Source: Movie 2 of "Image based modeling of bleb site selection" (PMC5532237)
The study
The authors film Dictyostelium cells chemotaxing to cyclic-AMP, squeezed flat under a thin agarose layer. They use the real cell outlines in a physical model to ask what decides where blebs (fast, pressure-driven bulges of the membrane) form.

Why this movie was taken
The caption says only "Movie 2", so the match is inferred. It most likely belongs to the experiments on Talin A, a protein linking the membrane to the actin cortex. These cells lack their own Talin A and Talin B and carry Talin A fused to mNeon. One cell is shown in a single panel. The colour appears to be mNeon intensity (blue low, through green to yellow higher) over a grey transmitted-light image. Agarose was either 0.7% (less resistance) or 2% (more resistance); 2% is likely from the movie order, but not certain. The Talin series had 30 time points at 2 frames per second, matching the 30 frames here. No clock or scale bar is visible in the first and last frames.

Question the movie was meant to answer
How is Talin A distributed around a migrating cell, and how does this compare with where the cell edge protrudes?

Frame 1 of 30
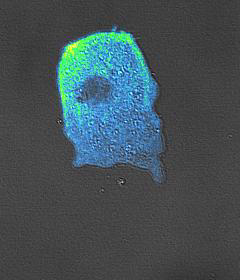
This Dictyostelium cell crawls toward cyclic-AMP while flattened under agarose. Myosin contracting the actin cortex pressurises its cytoplasm. Where the membrane tears free of the cortex, that pressure inflates a bleb, and a new cortex then normally assembles beneath the bare membrane. Talin A helps hold membrane to cortex, and because the cell lacks its own Talin A and B, Talin A–mNeon is the only talin here. The experiment asks whether the edge protrudes where this linker is sparse.

The cell is already strongly polarised. Talin A–mNeon is concentrated along one smooth, taut end, peaks at one corner there and runs down both flanks, while the opposite end has little and carries an uneven, lobed margin. In other studies Talin A gathers at the rear cortex of migrating Dictyostelium, so the Talin-poor end is probably the front; a single frame cannot prove direction. On one flank, a rounded, Talin-poor bulge lies outside a faint Talin A line that continues the body's contour. This is probably a bleb whose membrane has left its old cortex, and Talin A, behind. The smooth oval excluding Talin A is probably the nucleus, though a large vacuole could look similar.

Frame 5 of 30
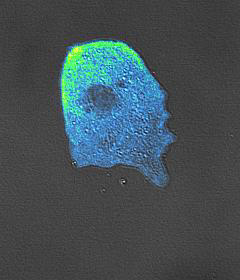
The cell is hauling in its Talin A-rich end while the opposite margin holds its ground, with one corner lobe broadening, so the earlier guess at front and rear is now well supported. The rear edge moves inward, the probable nucleus shifts the same way, and short spikes at the rear, probably retraction fibres, disappear. Contraction there probably drives cytoplasm forward.

The flank bulge behaves like a bleb. The membrane quickly fills out to join the next lobe, while the Talin A line behind it lingers faintly for one frame and is then lost. Probably the abandoned cortex is breaking down and releasing its linker. Talin A on this flank is now confined near the rear, and the edge ahead of it breaks into small points and notches. These could be several small blebs or actin-driven projections; no cortical scar distinguishes them. The Talin A-rich opposite flank stays smooth, so protrusion still favours linker-poor edge.

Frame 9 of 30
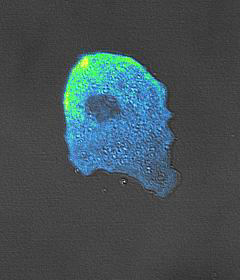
The cell is now moving as a whole. Over about two seconds its Talin A-rich rear keeps drawing inward, while the front corner lobe broadens and pushes on, and the rest of the front edges forward. Contraction at the rear probably supplies the pressure, though myosin is not visible here.

The flank that bulged earlier is regaining linker. Talin A first appears as a separate faint patch at the shoulder, then joins the rear band as a continuous line. Its separate start suggests local recruitment to a rebuilding cortex, though the shortening flank may also gather existing Talin A. At the shoulder a thin strip of cell lies outside this line, so a small new detachment is also possible.

Talin A on the opposite flank strengthens into a second peak near the rear. Farther forward, where it fades, the formerly smooth edge becomes slightly scalloped. The front lobe widens through Talin-poor edge, but without a visible cortical scar it could be blebbing or actin-driven.

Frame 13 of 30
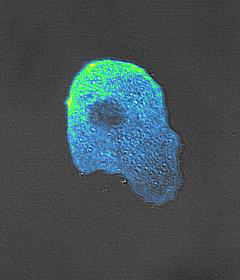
The cell is channelling its advance into one front lobe while the other front corner stalls. The rear keeps drawing in, and granular cytoplasm moves into the lobe, as expected if rear contraction drives flow forward. The notch between lobe and flank fills first, then this Talin-poor edge swells into a broad shoulder. Between the last two frames, the lobe's other side also rounds outward as a smooth, granule-poor bulge. That speed and the granule-free rim suggest blebbing, but without a visible cortical scar actin-driven spreading remains possible.

Nearer the rear, the flank's small points are smoothed away, and the thin strip outside Talin A at its shoulder does not enlarge, so any detachment there was minor. The opposite flank also loses its scalloping as its Talin A line extends forward. Its Talin A peak stays almost still along the direction of travel while the rear advances, and a tiny spike appears there: perhaps an attachment to the substrate, since talin also serves adhesion.

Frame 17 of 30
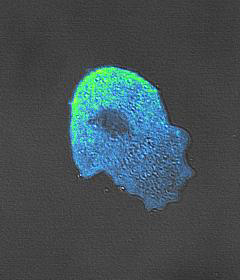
The cell is turning its front into a wider set of protrusions and swinging toward the flank that bulged earlier. Cytoplasm keeps filling the main lobe, whose edge first spreads and smooths, then breaks into points separated by concave stretches. The shoulder sharpens into a corner and, within the last half second, swells into a rounded, Talin-poor bulge. That burst fits a bleb, but no abandoned Talin A line is visible behind it. The points may be local actin-driven projections, or places still attached to cortex or substrate.

The rear continues to retract while its Talin A evens out: the peaks at the rear and on the opposite flank dim, leaving a more uniform band that reaches farther forward along the opposite flank. Contraction therefore does not need a local Talin A peak to keep the rear moving. On the bulging flank the band ends abruptly at the rear corner, well behind the bulge, so protrusion still favours linker-poor edge.

On the opposite flank, the tiny spike lags as the edge draws away, supporting an attachment or retraction fibre. The probable nucleus moves forward with the body. A small Talin-free spot, probably a vesicle, lies just behind it and then seems to touch it, giving it a trailing point.

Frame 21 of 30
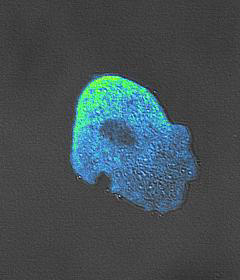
The cell is extending its Talin A-lined region along both flanks while pressing more of its front outward. On the previously bulging flank, Talin A no longer stops at the rear corner: it advances over about two seconds to the base of the new bulge, which remains poor in linker. This probably reflects recruitment to cortex behind the bulge, though sliding from the contracting rear could contribute. The rear still retracts, and the opposite flank's tiny spike disappears, consistent with release of an attachment.

The bulge hardly grows further. Instead, within the last half second, concave stretches beside it swell outward, and the stalled front corner and neighbouring lobe push forward around their notch, leaving a narrow cleft. Such bursts through Talin-poor edge suggest blebbing, without a cortical scar to confirm it. The cleft's base may still be held by cortex or substrate.

The small Talin-free spot behind the probable nucleus separates from it again and fades from view, while the nucleus keeps its oval outline. That fits a vesicle drifting past rather than a deformed nucleus.

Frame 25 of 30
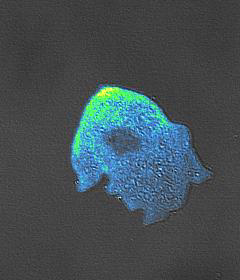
The cell is rebuilding a bright Talin A peak at its rear corner while its Talin-poor front stretches into points. The rear and opposite flank keep moving inward. Along the opposite flank the Talin A line brightens by about half. Its front end does not slide back: it creeps slightly forward and then holds, so the line shortens only because the rear catches up. That favours new Talin A joining this cortex, rather than cortex simply being swept rearward, though shortening of the flank could also concentrate it. On the other flank Talin A stays at the bulge's base, and the bulge, still linker-poor, stops growing.

The corner beside that bulge shoots into a triangular projection, mostly within half a second, then slows. The stalled front corner also sharpens, and the main lobe later pushes out a tip. The first burst has bleb-like speed, but the tapered shapes and concave sides are less typical of pressure-inflated domes, so actin or tethering to the substrate may shape them.

The cleft's mouth widens while its base stays fixed, so cortex or adhesion may hold it back. A small Talin A spot appears just inside the base, but in the latest frame only, too briefly to show that Talin A is the tether.

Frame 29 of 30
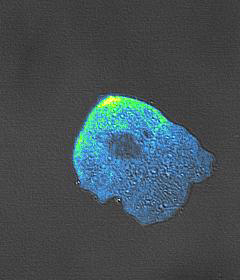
The cell is rounding out its front by filling the gaps between projections, while its rear keeps retracting under the Talin A-rich cap. The main lobe first fills the concave stretch beside its tip. Then the lobe next to the cleft sends a rounded, smooth bud across the cleft's mouth, and within the next half second the cleft is gone and the stalled corner and lobe are continuous. The bud suggests that the lobe closed over the gap, although the cleft's floor could have pushed out at the same moment. The Talin A spot at the base is already diffuse a full second before the cleft vanishes, so nothing ties the closure to release of Talin A.

On the other flank, the membrane between bulge and triangular projection advances in steps to a smoother contour, then the projection's point widens into a blunt end. Filling concave, Talin-poor edge fits blebbing, although no clear scar marks the old cortex. Talin A still stops at the bulge's base, and its front end on the opposite flank also barely moves. Both ends hold their place while the rear advances toward them, so the Talin A-lined region is shortening from behind.

A small Talin-free spot is again visible beside the probable nucleus, where one showed for roughly the first four seconds. A vesicle or contractile vacuole would look like this.

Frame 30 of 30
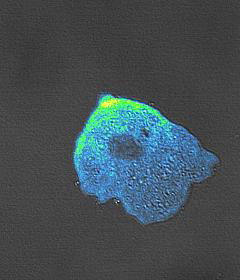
The cell keeps pulling in most of its rear, but the rear corner forms a small nub. On one side of it the edge draws inward and straightens; the nub's tip stays nearly fixed, while its other face moves outward by about 2% of the cell's length in half a second. The Talin A peak moves in with the body, leaving less Talin A in the nub than beneath it. A lagging attachment or early retraction fibre would explain the fixed tip but not the outward face, so a tiny bleb at the rear is a serious alternative. If so, even Talin A-rich edge can give way. One frame cannot decide.

At the front, the concave edge beside the formerly stalled corner swells within half a second into a rounded, Talin-poor shoulder. The triangular projection lengthens and sharpens again, while the main lobe barely moves. The shoulder looks bleb-like, but without a visible cortical scar either protrusion could involve actin.

The movie ends with Talin A capping the contracting rear and most outward movement at linker-poor edge. That association fits weak membrane–cortex attachment favouring protrusion, but does not prove it: much linker-poor edge stays still.

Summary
Talin A tethers membrane to cortex. Contraction probably pressurises the cytoplasm and drives it toward weakly tethered edge, although this movie shows neither myosin nor actin. Times assume 2 frames per second.

At 0 s the cell is already polarised, with a Talin A-rich rear and a Talin A-poor, lobed front. A flank bulge lies outside a faint Talin A line, the clearest bleb-like event. That line is lost by 2 s, and by 4 s Talin A reappears along that flank's shoulder.

From 4 to 8 s the rear retracts and granular cytoplasm fills one front lobe. The bright Talin A peaks dim by 8 s, and the rear peak returns by 12 s; the rear retracts throughout. A rounded bulge appears suddenly on the same flank near 8 s. Talin A reaches its base by about 10 s and stays there. A triangular projection shoots out by 12 s, a lobe closes over a front cleft by 14 s, and a rear nub forms at 14.5 s. Over the movie the rear advances farther than the front, so the cell shortens by about an eighth and widens by over a quarter, turning toward the bulging flank. Its footprint hardly changes, so it redistributes its contents rather than spreading.

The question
Talin A forms a cap along the rear edge, extends unequally along both flanks and is sparse at the front. Of the edge that moves outward fast, about 70% lies in the Talin A-poorer half and only about 3% in the richest quarter, which mostly retracts. Frames 1, 9, 17, 25 and 30 show this; frame 1 best shows Talin A left behind a bulge. A second cell in the companion movie also keeps a bright rear cap and a dim, lobed front.

The movie answers the distribution clearly and the comparison with protrusion partly. More than half of the linker-poor edge is still at any moment, so low Talin A alone does not select a site. In other work, cells lacking Talin A make fewer and smaller blebs, probably because pressure falls (PMC12699424), so the linker does more than block blebs. This remains a correlation, and without an actin marker most protrusions cannot be classified as blebs. Polarity itself could set both patterns.

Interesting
1. Talin A stops at the bulge's base from about 10 s to the end. The boundary holds its place on the substrate while the rear advances by about a tenth of the cell's length, which argues against continued sliding. Talin A appears to prefer actin stretched by myosin (PMC6449030), so cortex rebuilt in the bulge may not yet be under enough tension to bind it. I am confident of the boundary, not the cause. Image actin and myosin alongside Talin A, and photobleach the boundary to measure exchange.

2. The cleft's base stays fixed for about 3 s while its sides advance, then a neighbouring lobe buds across its mouth and the gap is gone within half a second. Something probably held the base. A Talin A spot there is distinct in one frame only and fades a second before closure, so there is little evidence that Talin A is the tether. Faster imaging of many clefts, with surface-contact imaging, would test this.

3. A flank spike lags beside a Talin A peak from about 5 s and is released by 9.5 s. At 14.5 s a rear nub appears beside another peak, but part of it moves outward, so it may be a small bleb rather than an attachment. Talin A may transmit contraction to adhesions. Confidence is moderate for attachment at the spike, and low for the nub and for Talin A's role. Traction measurements and adhesion-defective talin mutants could test it.

